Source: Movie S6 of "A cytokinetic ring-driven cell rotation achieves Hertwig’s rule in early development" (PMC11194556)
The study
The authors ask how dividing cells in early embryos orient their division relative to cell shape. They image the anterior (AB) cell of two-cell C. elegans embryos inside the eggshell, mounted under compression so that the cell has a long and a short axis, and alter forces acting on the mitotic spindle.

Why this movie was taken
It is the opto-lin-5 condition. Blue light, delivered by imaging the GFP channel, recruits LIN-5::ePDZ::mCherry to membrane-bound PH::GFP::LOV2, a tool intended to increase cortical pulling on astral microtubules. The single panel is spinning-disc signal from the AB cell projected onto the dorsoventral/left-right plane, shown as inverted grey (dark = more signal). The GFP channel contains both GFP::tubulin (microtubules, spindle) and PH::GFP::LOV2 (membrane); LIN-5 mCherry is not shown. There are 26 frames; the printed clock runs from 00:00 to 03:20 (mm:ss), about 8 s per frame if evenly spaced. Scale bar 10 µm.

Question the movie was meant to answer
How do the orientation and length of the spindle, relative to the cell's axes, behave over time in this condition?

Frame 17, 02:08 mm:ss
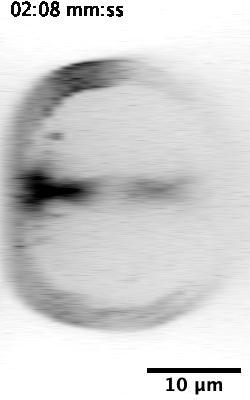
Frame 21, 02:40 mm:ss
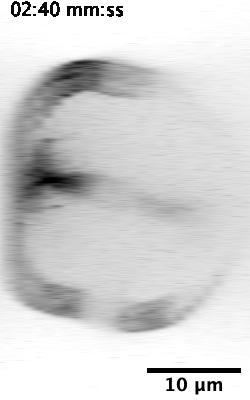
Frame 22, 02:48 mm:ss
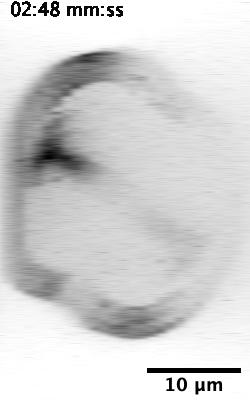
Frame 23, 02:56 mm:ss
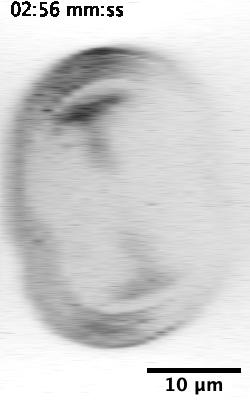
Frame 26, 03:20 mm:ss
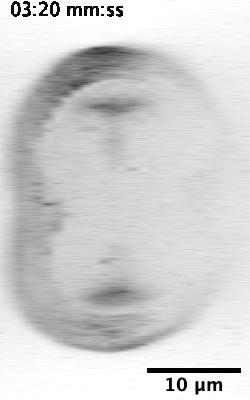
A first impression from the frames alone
The late turn has the time course of escape from an unstable equilibrium, not of constant rotation. Seen: tilt from the short axis reads about 2°, 13°, 33°, 70°, 84° and 88° at 8 s steps, then stops without visible overshoot. The tangent of the tilt rises roughly three- to fourfold per frame from 02:40 to 03:04. Established mechanics: an overdamped body under a torque proportional to sin(2 × tilt), the simplest shape-dependent torque, gives exponential growth of that tangent. Inference: the dynamics fit a dividing cell or spindle relaxing down a shape-dependent landscape after a small initial tilt. A steady chiral flow might only choose the direction. Only a few points lie on the curve, the faint far pole adds several degrees of error, and other accelerating processes could look similar.

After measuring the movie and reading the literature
Spindle turn speeds up, then slows on target
In one compressed worm embryo the late spindle turn starts slowly, runs fastest near half-way and slows as it lines up with the long axis, which is the behaviour the source paper's own formula for a ring-driven cell rotation already describes.

When the AB cell of a compressed worm embryo is made to pull harder on its spindle, the spindle sits across the cell and then swings to the long axis. The first reader saw that the swing begins slowly, accelerates and settles without overshoot, and read this as motion down a shape-dependent landscape.

The limits come first. The cause cannot be tested here, because myosin is not shown. The curve rests on one embryo and about four informative points. It does not repeat cleanly: the other three turning embryos end near the long axis, but none shows a clean slow-fast-slow course, and one (S7) fits constant speed better than the shape-torque law (3.9 against 2.7 degrees).

In this embryo the time course is real. Tracked tilts are 2, 14, 34, 72, 83, 86 and 86 degrees at 8 s steps. Speed peaks at 4.7 degrees per second in the step that spans 45 degrees. A torque proportional to sin(2 x tilt) fits to 2.2 degrees; constant turning misses by 5.7. A ramped torque or another relaxation law cannot be excluded, and slow z-sectioning shifts the readings by less than a degree in simulation.

The idea of a fixed unstable state left after a small tilt is doubtful. At frame 8 the spindle tilted 18 degrees and came back, as did a 14-degree tilt in the other opto-lin-5 embryo. Yet the returns are no stronger than shuffled angles give, so a restoring force is not shown. Before the turn a gap in the membrane label opens at frame 18, while tilt is near zero, and then moves as the cell turns. That this gap is the contractile ring is inference, and it could not be checked in S9. One embryo with impaired myosin did not turn, but its spindle also stayed short.

The source paper already contains the result. It derives speed proportional to ring tension times sin 2φ, solves it as an exponential in the tangent, tests it on 14 divisions at 2 s, and names one axis a stable and the other an unstable fixed point. Its tension grows with time, which is the reader's own rival. It says pulling favours the short axis and the ring the long one. The opto-lin-5 figures (2C, S2, S3C, S4A) show angle, length, fluctuations and LIN-5, without fitting the law.

One loose end is direction. In Fig. 2C about 13 of 15 opto-lin-5 spindles leave by the same side, but about 6 of 10 at 25 °C, so a handed bias remains a weak lead. The useful test is 1-2 s imaging of opto-lin-5 embryos with myosin labelled and known orientation.

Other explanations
Escape from an always-unstable state: about 10%. For: constant-rate sin fit in S6. Against: tilts of 17.8° (S6 frame 8) and 14.5° (S9 left frame 9) did not escape, though at 8-10 s sampling with rocking this is suggestive only.
Steady chiral flow alone, constant speed: about 3%. Against: rms 5.7 vs 2.2° in S6; S4 and S7 turn in opposite senses and both end on the long axis. For: S7 fits constant speed better. It may set direction, see novel case.
Elongation in limited space without ring torque: about 7%. For: length grows with tilt, and the non-turning S9 right embryo also does not elongate, so it cannot exclude this. Against: the membrane gap precedes the turn (1 embryo), and the paper shows ring and spindle co-rotating (Fig. 3D).
Imaging artefact: under 2%. These rivals can coexist; figures are for each as the main cause and are judgement.

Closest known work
PMC11194556 (source, opened): same law, same stable and unstable axes, 14 embryos at 2 s. Left as new: only that one opto-lin-5 spindle is compatible with it.
PMC6803361 (passages read): compression-induced rotational cortical flow in the one-cell embryo; no tangent law in those passages.
PMC7394549 (passages read): chiral flows and spindle skew in AB, which the source treats as a later, different rotation; no shape-torque law in the passages read.
PMC6214656 (not opened, abstract): light-controlled LIN-5 tool.

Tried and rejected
Z-sweep skew: simulated, <1°. Restoring force before the turn: no more than shuffled. Constant versus ramped torque: not separable in S6. My first draft's slow-fast-slow in 3 of 3 other embryos: withdrawn after fits. Constant-rate ceiling as the novel case: dropped, since it depends on the assumed plateau and S9 left has uneven rates (0.29, 0.05, 0.14 per s). Membrane gap in S9: measure failed, no conclusion. First outline script crashed and was redone.

